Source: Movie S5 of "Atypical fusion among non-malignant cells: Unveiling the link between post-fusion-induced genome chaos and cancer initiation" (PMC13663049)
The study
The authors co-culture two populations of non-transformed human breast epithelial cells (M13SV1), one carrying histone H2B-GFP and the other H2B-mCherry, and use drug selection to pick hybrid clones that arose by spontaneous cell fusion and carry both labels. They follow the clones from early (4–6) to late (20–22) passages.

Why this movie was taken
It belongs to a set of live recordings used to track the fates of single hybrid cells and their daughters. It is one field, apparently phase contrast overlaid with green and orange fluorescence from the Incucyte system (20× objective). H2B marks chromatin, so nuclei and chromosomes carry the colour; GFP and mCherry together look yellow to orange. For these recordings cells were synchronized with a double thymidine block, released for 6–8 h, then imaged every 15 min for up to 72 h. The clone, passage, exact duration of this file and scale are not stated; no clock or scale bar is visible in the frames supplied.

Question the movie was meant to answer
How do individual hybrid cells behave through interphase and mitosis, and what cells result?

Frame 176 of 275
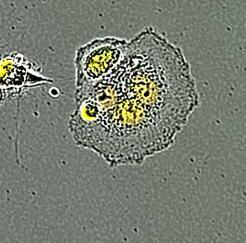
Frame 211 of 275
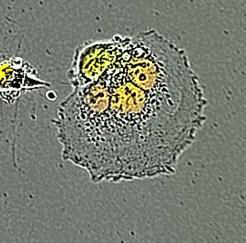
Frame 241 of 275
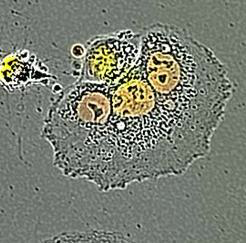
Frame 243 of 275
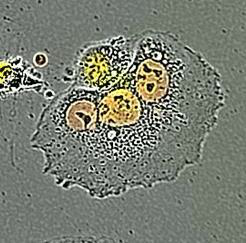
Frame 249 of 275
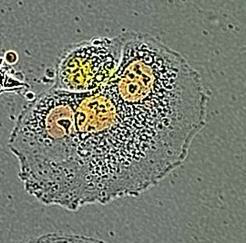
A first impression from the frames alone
Nuclei in apparently one cytoplasm diverge in H2B-mCherry to H2B-GFP balance. Seen: all three nuclei shift toward H2B-mCherry to different degrees, the initially smallest most, while the smaller hybrid's nucleus stays near its earlier balance. The ranking persists for more than 25 h at the stated interval. Established: both histones are made from cytoplasmic mRNA, so shared cytoplasm should offer every nucleus a similar new pool. Inference: the ratio may report the fraction of new histone, so a nucleus with little inherited chromatin that grows proportionally most would shift most. Different import, DNA replication, histone turnover or local mRNA supply are alternatives.

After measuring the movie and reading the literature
One nucleus in a shared cell shifts colour
In one giant fused cell, the smallest of three nuclei that began with a similar mix of green and red histone label ended up clearly less green than its two neighbours over about a day, but this is a single cell in a processed video and the cause is untested.

What cannot be tested comes first: the file is a compressed colour overlay, so raw GFP and mCherry, DNA content and replication are unavailable, and no cause is shown. The finding is one outlier nucleus of three in one cell.

A mitotic hybrid cell merges with its interphase neighbour at about frame 103, rounds up, and yields a large cell with three nuclei plus a small cell. This refusion is what the authors titled the movie for. At frame 157 the three nuclei look alike: displayed green/red 0.89, 0.88, 0.85, though the smallest is noisy in adjacent measurements. All three then drift toward orange while the small cell stays at 0.92-0.96 to frame 258. By 258 the smallest is at 0.42, the others at 0.71 and 0.62. At equal red brightness in frame 274 the smallest shows green 31 and both sisters 50. It stays lowest for every display setting tried. The order of the two sisters is not secure: it vanishes in that bin at 274 and reverses at frame 196.

The phrase 'shift toward mCherry' needs correcting. In the outlier, displayed red per pixel is flat and green falls by 40%. Dilution of inherited chromatin by redder new histone is the likeliest reading, at about even odds. A whole-cell change in output is plausible since cells in another movie span about 0.34-1.5. The link to growth is weaker. The outlier's area rose most by frames 227 and 274, but not by 258, where its mask looks cut short. A common pool predicts 0.58 for it, not 0.43. That misfit might suggest nucleus-specific uptake, but an assumed hidden green black level of 15 to 30 removes the apparent shortage of new green. Thickness and histone exchange are also unknown. One shared cytoplasm is inferred from the lack of the bright border that surrounds the small cell.

No repeat was found in 2 of 2 measurable movies, where nuclei of one apparent cell agreed to about 10%, with merged masks in some frames. Three others were unsuitable.

The source passages and Fig S1 do not plot label ratio among nuclei; main Fig 3B could not be opened. Unequal histone label in one compartment is known in fungi, and unequal import in human micronuclei. The raw channels deserve a look; nothing wider is claimed.

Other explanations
1. Display black level, gamma or flattening as a main contributor (about 25%). For: final means of S, T and C lie near one line with a negative green intercept; U has intercepts of -12 to -19; a black level removes the apparent green shortage in S. Against: S is less green at equal red (31 v 50), and lowest under every setting tried.
2. Nucleus-specific import, histone turnover or local supply (about 13%). For: apparent added-label ratio S 0.27 v C 0.54 and T 0.46. Against: that contrast depends on a linear display (see above), and no repeat in 2 of 2 measurable movies.
3. Hidden membrane making S a separate cell (about 7%). For: low resolution; one cytoplasm is inferred. Against: the bright border seen around U is absent between S, C and T.
4. Inherited difference from the two refused cells (about 3% alone). For: the upper cell was more orange, 0.77 v 0.95, before merging. Against: similar values at 157.
5. Bleaching or spill from U (about 2%): U is stable and distance does not predict rank, though C has a greener U-facing side.

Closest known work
Nearest opened: PMC6095493 (passages): in Aspergillus, photoactivated or GFP/RFP-labelled histone H1 spreads unevenly among nuclei in one compartment; mRNA exchange not ruled out. Same: unequal two-colour histone in shared cytoplasm. Differs: fungus, H1, genetically distinct nuclei in the heterokaryon work.
PMC6051344 (passages opened): micronuclei in RPE-1 cells have impaired import. Same: nuclei of one human cell need not handle protein alike. Differs: micronuclei, no two-colour H2B ratio.
Abstracts only: PMC8360590 (model with mRNA kept near its nucleus), PMC7733460 (myonuclear transcription differs), PMC13672370 (nuclear instability after slippage).
Left as new: one human hybrid cell in which one of three nuclei drifts in displayed H2B-GFP/H2B-mCherry from a similar start. Eight searches of open papers found no match; that is not proof of absence.

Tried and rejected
Automatic tracking merged nuclei before about frame 203, so hand-placed keyframe seeds and discs were used. A pure line-with-offset account of the final colours failed the equal-red comparison for S. Spill from U: distance does not predict rank, though C is greener toward U at 274 (0.77 v 0.64) and T the opposite (0.59 v 0.72). Simple common-pool dilution gave the right direction but too small an S shift, and the size of that misfit depends on display linearity. A robust C/T ranking was not upheld at equal red. Frame 243 was discarded for S and C.

